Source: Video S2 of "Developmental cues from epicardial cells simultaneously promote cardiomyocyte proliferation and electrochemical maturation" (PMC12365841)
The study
The authors combine cardiomyocytes made from human induced pluripotent stem cells with epicardial cells or their derivatives, in flat cultures and in 3D engineered heart tissues (cells cast in a fibrin gel), and test what this does to cardiomyocyte proliferation and maturation.

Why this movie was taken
It is one of five calcium movies, one per tissue condition. This one should be the cardiomyocyte plus epicardial cell tissue kept without the TGF-beta inhibitor SB431542, so that epicardial cells are free to undergo epithelial-to-mesenchymal transition (CM + EPC->DC). Tissues were assessed after about 29-30 days of culture. The single red channel is taken to be a calcium-sensitive dye, brighter when calcium rises; the dye is not named in the main text. The flat cultures were recorded under pacing; whether this tissue was paced, the stem cell line and the frame interval are not stated. One panel, no printed clock. Scale bar 200 µm.

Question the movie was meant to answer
Does the calcium signal in this tissue change over time, and if so, how and where?

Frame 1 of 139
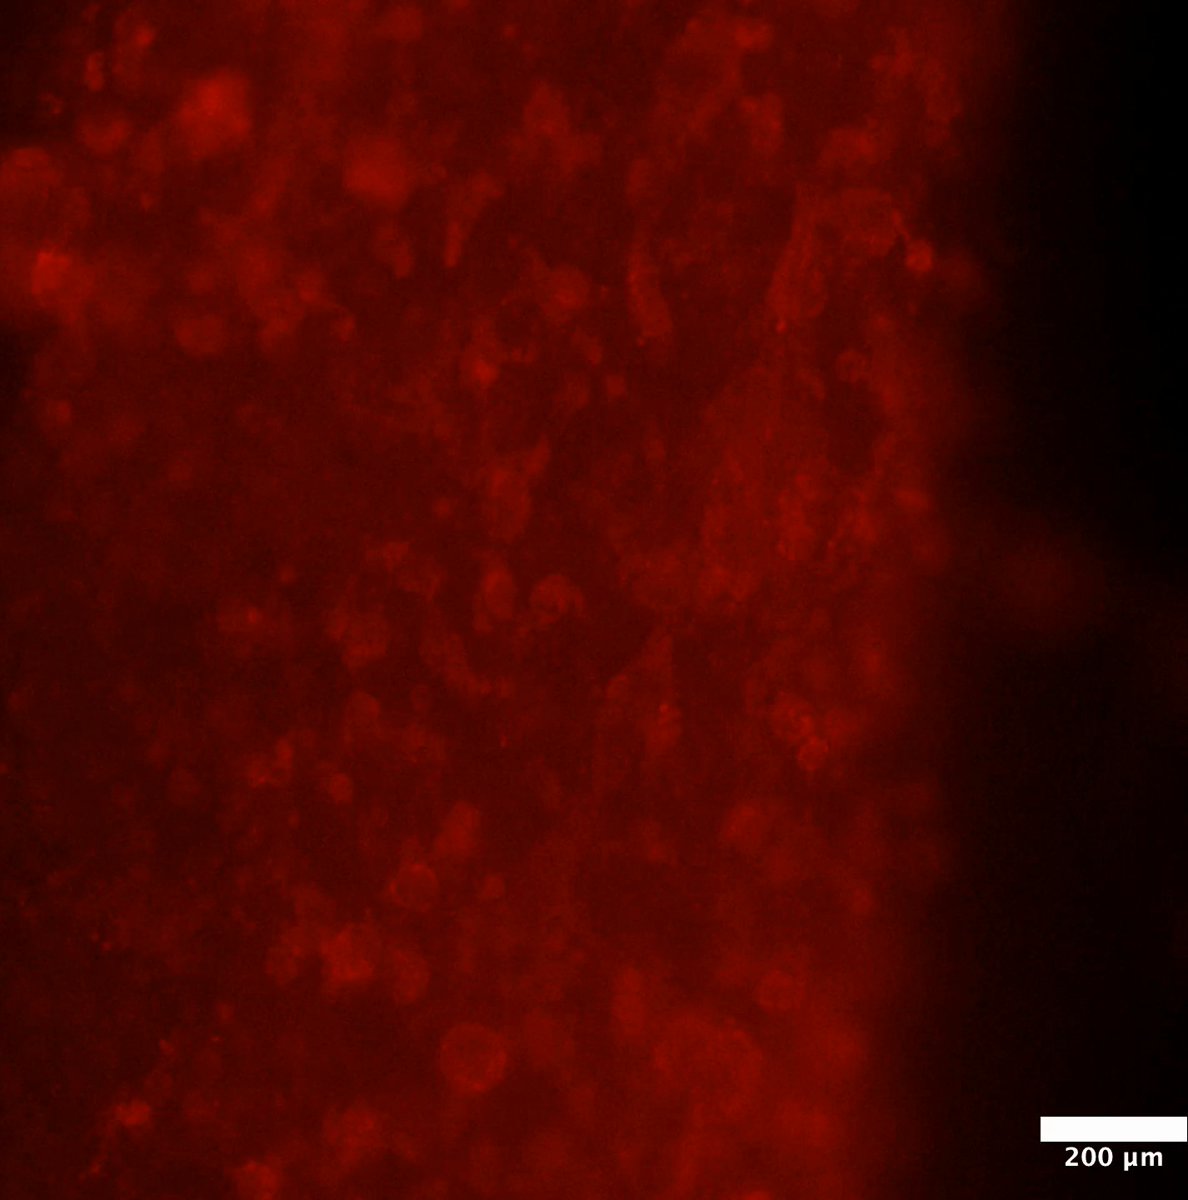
This engineered heart tissue is a fibrin gel in which human stem-cell-derived cardiomyocytes share space with epicardial cells that, without the TGF-beta inhibitor, are free to become fibroblast- or smooth-muscle-like derivatives. In cardiomyocytes generally, an action potential opens L-type calcium channels, and the entering calcium triggers a larger release from the sarcoplasmic reticulum through ryanodine receptors. Calcium then binds troponin to switch on contraction, and SERCA and the sodium-calcium exchanger clear it so the cell relaxes. Gap junctions carry excitation between cells, so a well-coupled tissue should flash almost as one; poor coupling would give patchy or delayed transients. The movie tests which of these this mixed tissue does.

Here the tissue holds dye throughout, up to its free edge, with a low, uneven signal and no sharp boundary between active and quiet regions. That would fit cardiomyocytes resting between beats, but a single frame cannot establish it. Brighter rounded bodies, some close to 90 µm across, are too large for typical single cardiomyocytes and are probably cell clusters; their brightness may reflect dye loading or thickness as much as calcium. Out-of-focus light from deeper cells blurs single-cell detail, and the dye alone cannot separate cardiomyocytes from epicardial derivatives.

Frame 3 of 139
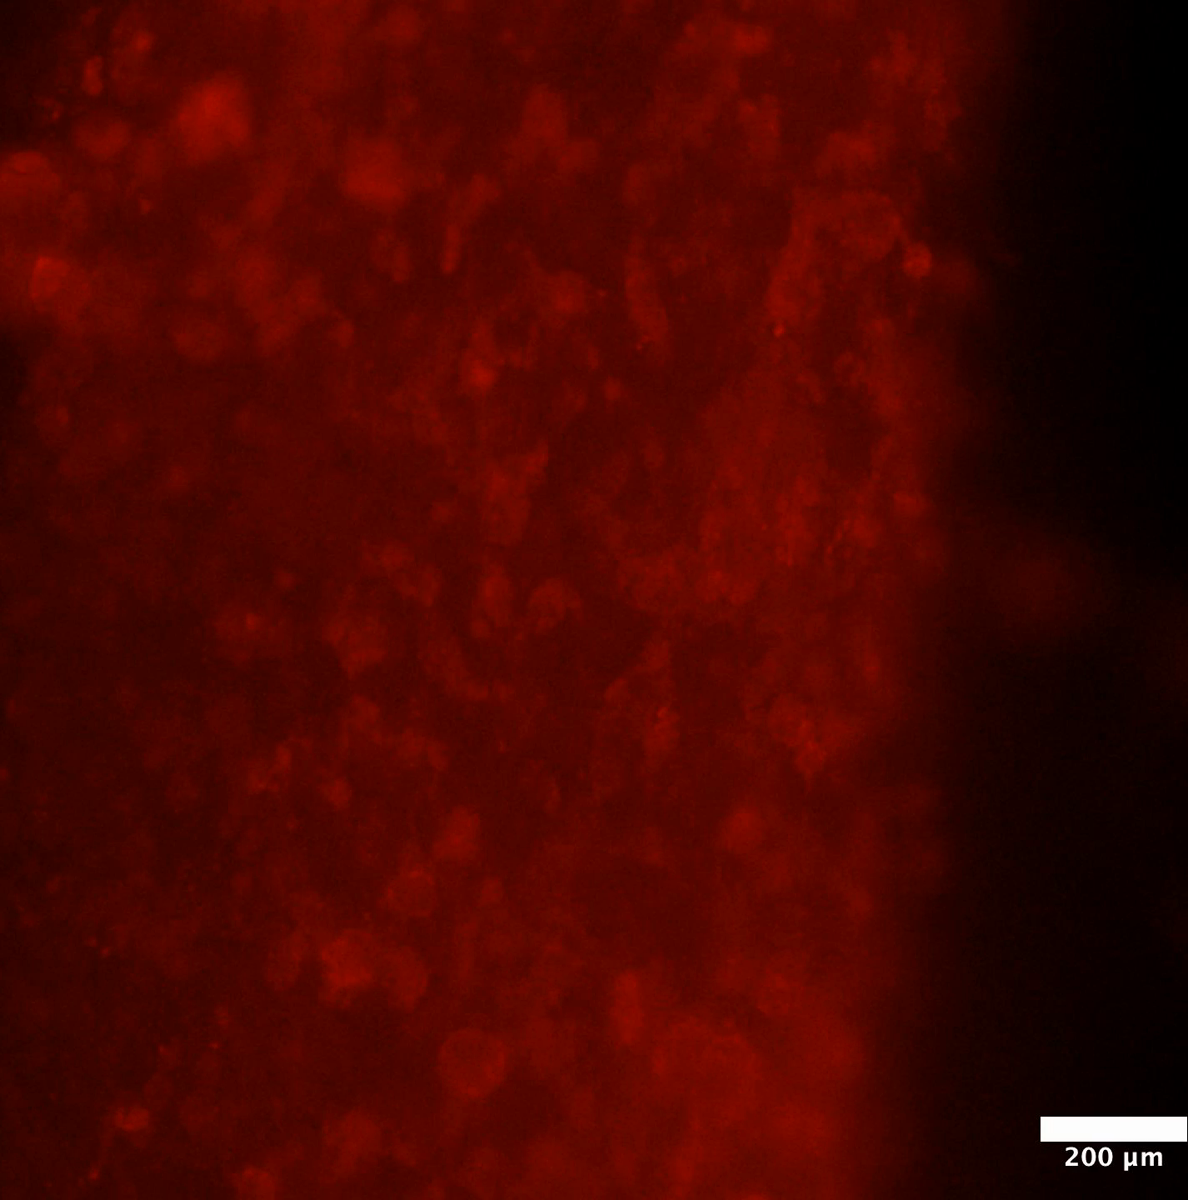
The tissue is probably finishing a relaxation. Its signal falls about 8% to a low at frame 2 and has regained most of that by frame 3, in the clusters and between them alike, with no region flashing and no front crossing. That would fit cardiomyocytes clearing the last calcium of a beat that began before the movie, with cytosolic calcium then starting to turn upward. The change is too small to tell from a lamp fluctuation yet.

The cells move together in one direction, mostly along the free edge, by about 5 µm and then about half as much. A slowing shift while the signal reaches its low would fit recoil of the fibrin and the epicardial derivatives as cross-bridges detach, because force in an engineered tissue is transmitted through the matrix. The whole field is carried along nearly as one body, so stage drift could look the same, and a single small shift cannot separate them. The cells may therefore have been in late relaxation rather than fully at rest, as I suggested earlier.

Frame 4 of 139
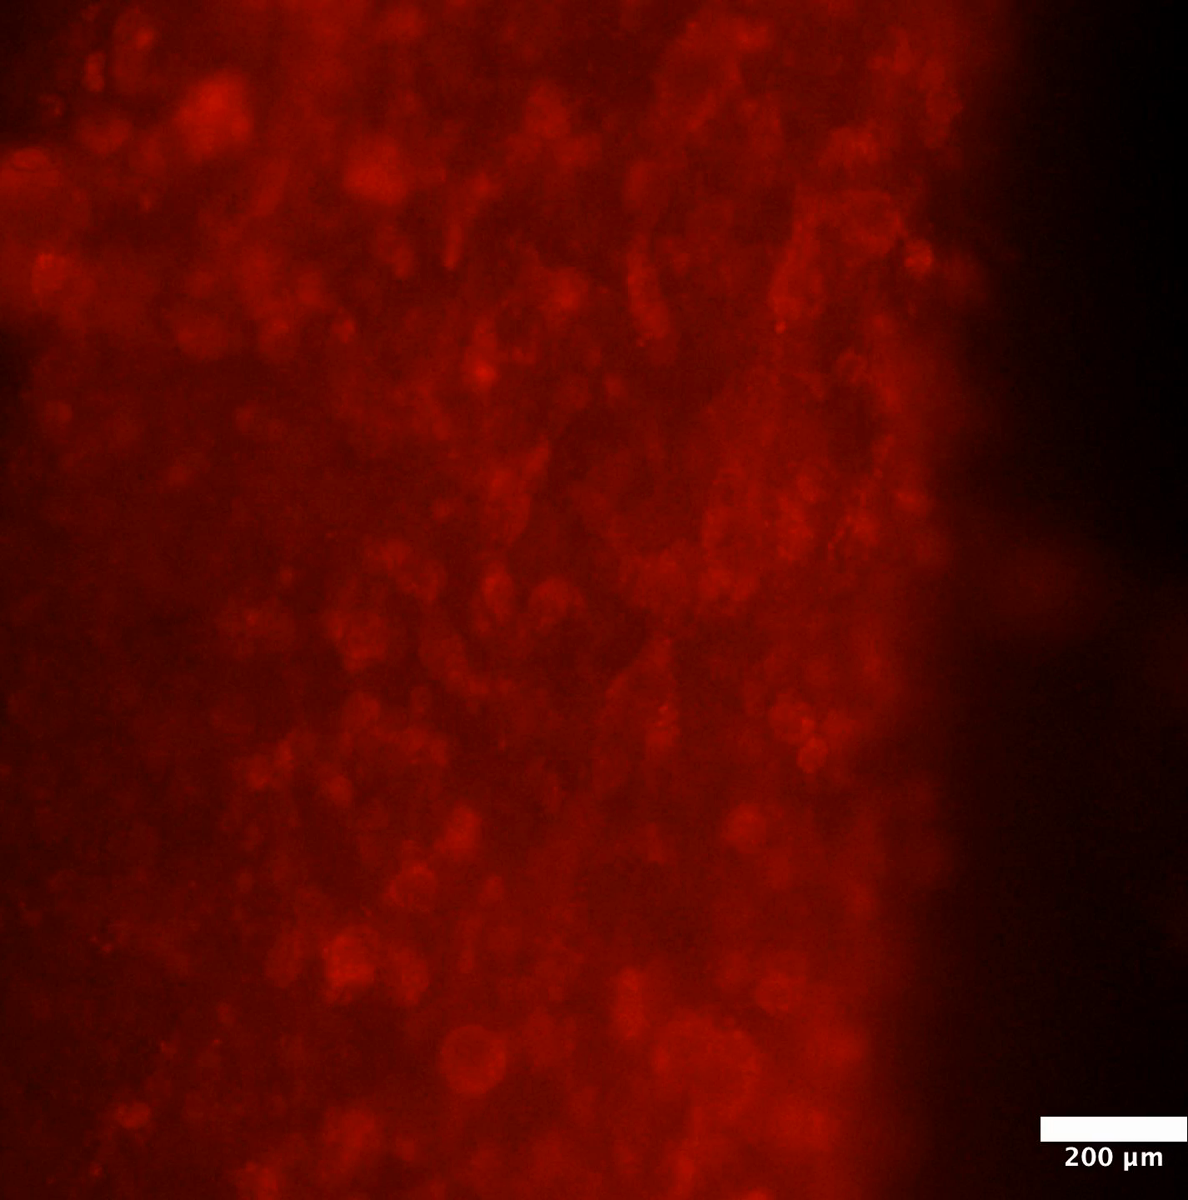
The tissue is probably starting a calcium transient: its signal rises nearly a fifth across the field in one frame, in the dim stretches between clusters as well as in the clusters and along the free edge, and somewhat less in the dim inner area. No front is visible, so if this is calcium, the cardiomyocytes are rising nearly together, as gap-junction coupling or shared pacing would allow. A lamp change alone should raise every region by the same proportion, which the weaker inner rise argues against.

The cells also reverse direction. After the slow shift of the last interval they move back about 5 µm, mostly along the free edge, with the whole field displaced together. A reversal at the moment the signal climbs fits the onset of contraction, as calcium binds troponin and cross-bridges begin to pull on the shared matrix. It also weakens the idea of one-way stage drift, although one reversal is not proof.

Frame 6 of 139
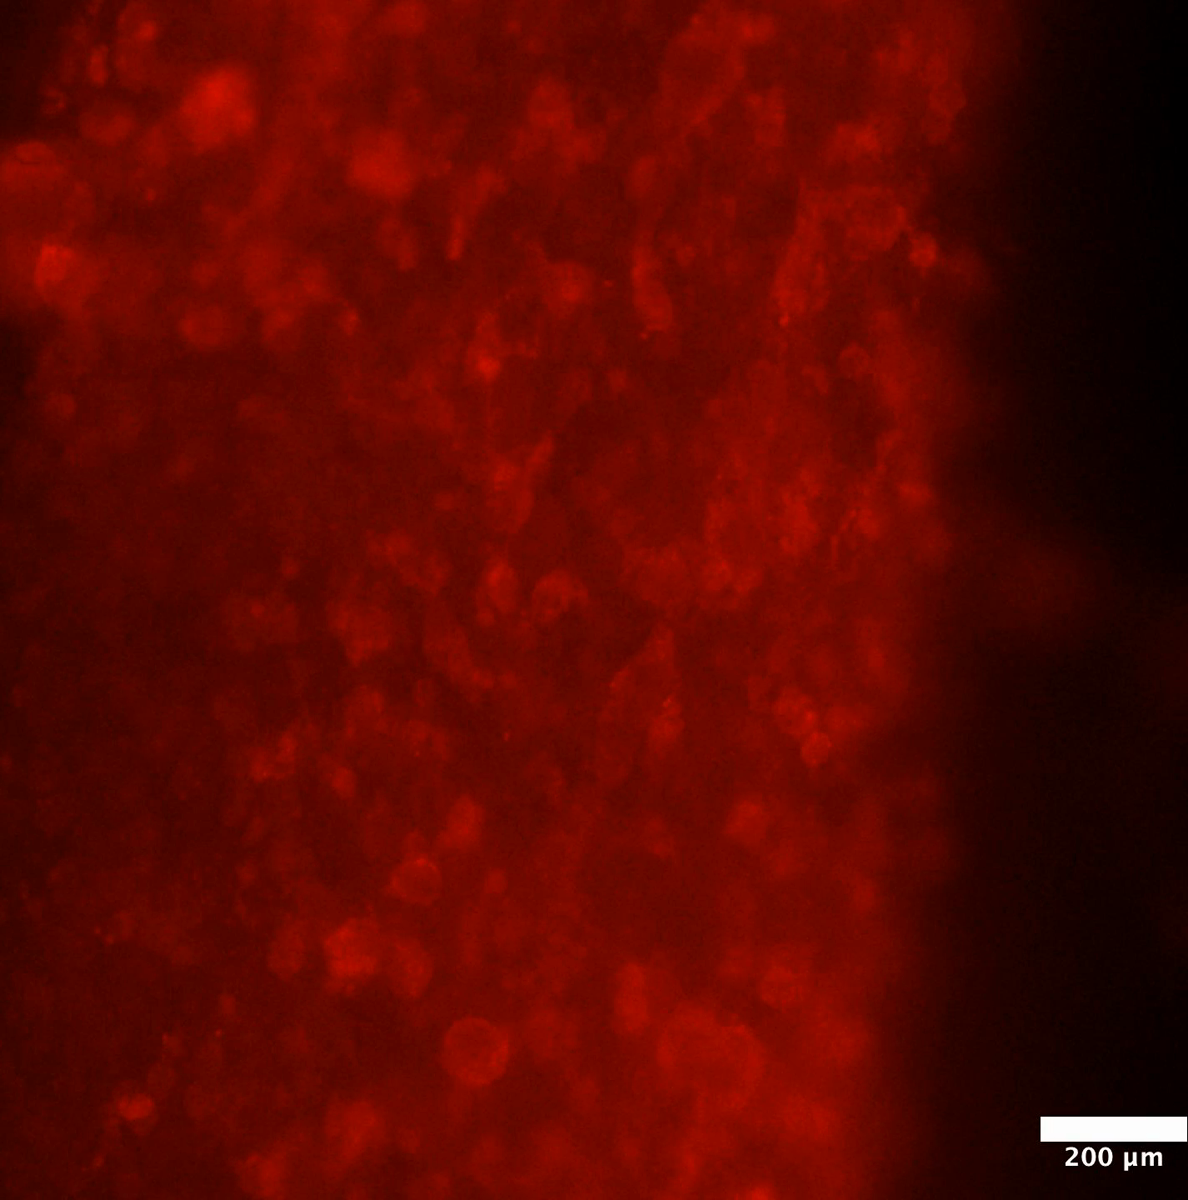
The tissue reaches the top of its calcium transient and is contracting. Its signal climbs another 7% to a peak at frame 5, about a quarter above frame 3, and has only just begun to ease at frame 6. Clusters, the tissue between them and the free-edge side crest within the same frame, with no front, which supports cardiomyocytes that are electrically coupled or excited together.

The cells keep moving in the direction they took up at frame 4, by about 11 µm in all, mostly along the free edge, with roughly two-thirds of it in the first step. The movement is therefore slowing just after calcium has peaked, as expected if troponin is activated and the cross-bridges are approaching maximum shortening. In human stem-cell-derived cardiomyocytes generally, contraction begins only after the calcium rise has started (PMC5754453), and the order here is compatible with that. The field moves almost as a unit, so the shortening that pulls it may lie partly outside the view.

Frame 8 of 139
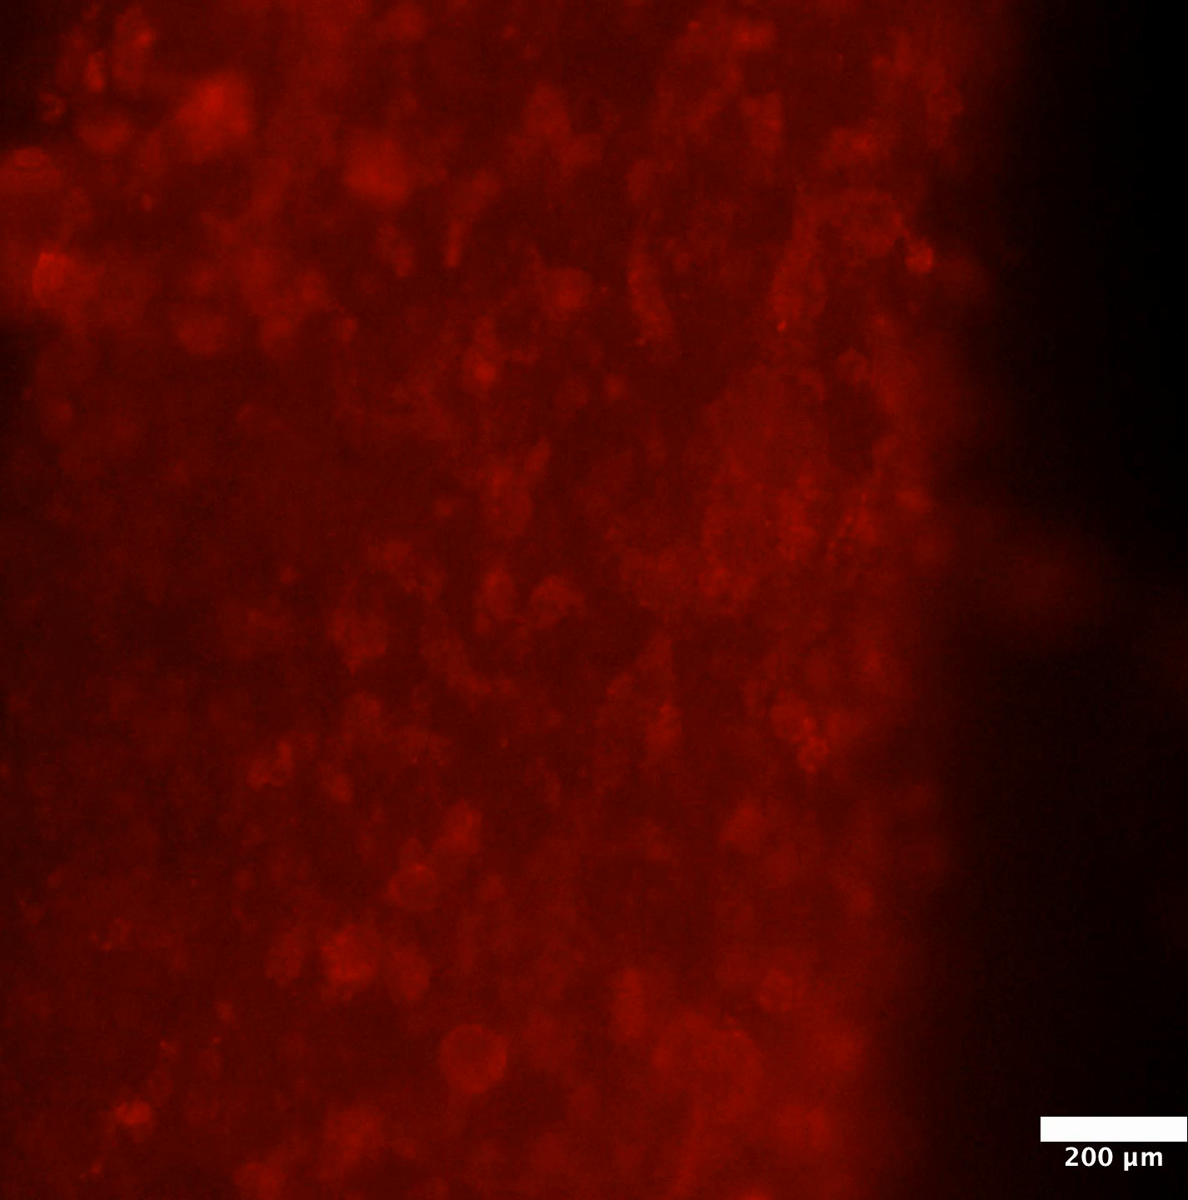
The tissue is lowering its cytosolic calcium and relaxing. Its signal falls by about 8% and then 10%, in the dim stretches between clusters as well as in the clusters and along the free edge, and less in the dim inner area. No region leads and no front crosses, which would fit coupled cardiomyocytes clearing calcium nearly together through SERCA and the sodium-calcium exchanger. The faint patch beyond the edge dims in the same proportion as the tissue. It may be out-of-focus tissue or scattered tissue light, so it cannot serve as a lamp control.

The cells now retrace their path, moving back roughly 8 to 11 µm, mostly along the free edge and more in the second step than the first. With the signal falling, this reads as recoil of the stretched matrix as cross-bridges detach. Out-and-back movement in step with the signal favours beating over drift.

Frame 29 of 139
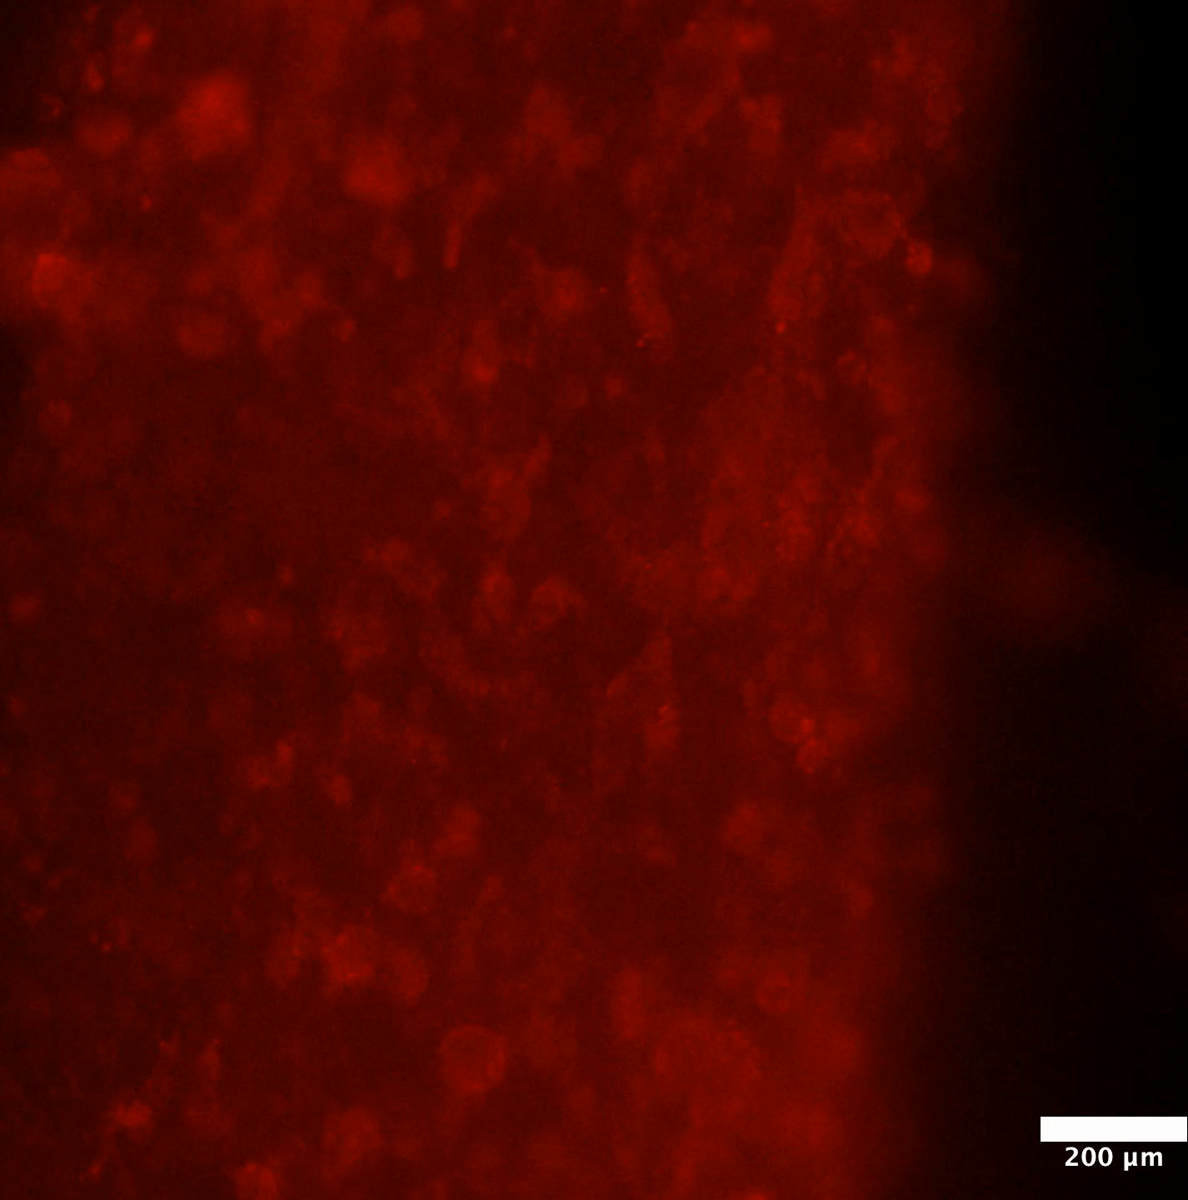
The tissue beats regularly, completing three calcium transients that peak at frames 12, 19 and 26 with nearly equal height and a spacing of seven frames. Clusters, the tissue between them and the free-edge side brighten together with no visible front, as expected if cardiomyocytes are electrically coupled, or if pacing excites them together. The signal climbs about 43% above its low near the free edge but only about 23% in the dim inner area. Lamp flicker would not easily give that difference, nor would it move the cells.

With each transient the cells travel about 16 µm along the edge and 7 µm across it, then return. They reach their furthest point roughly one frame or less after the calcium peak, as excitation-contraction coupling requires. The inner side moves a little more than the edge, but distances within the field hardly shorten, so contraction outside the view probably drives much of this movement.

Each rise takes about three frames and each fall about four. Coarse sampling could hide a sharper upstroke, as could slow calcium entry and release in immature cardiomyocytes, which generally have few T-tubules (PMC4055054). Light from neighbouring cells prevents assigning transients to epicardial derivatives.

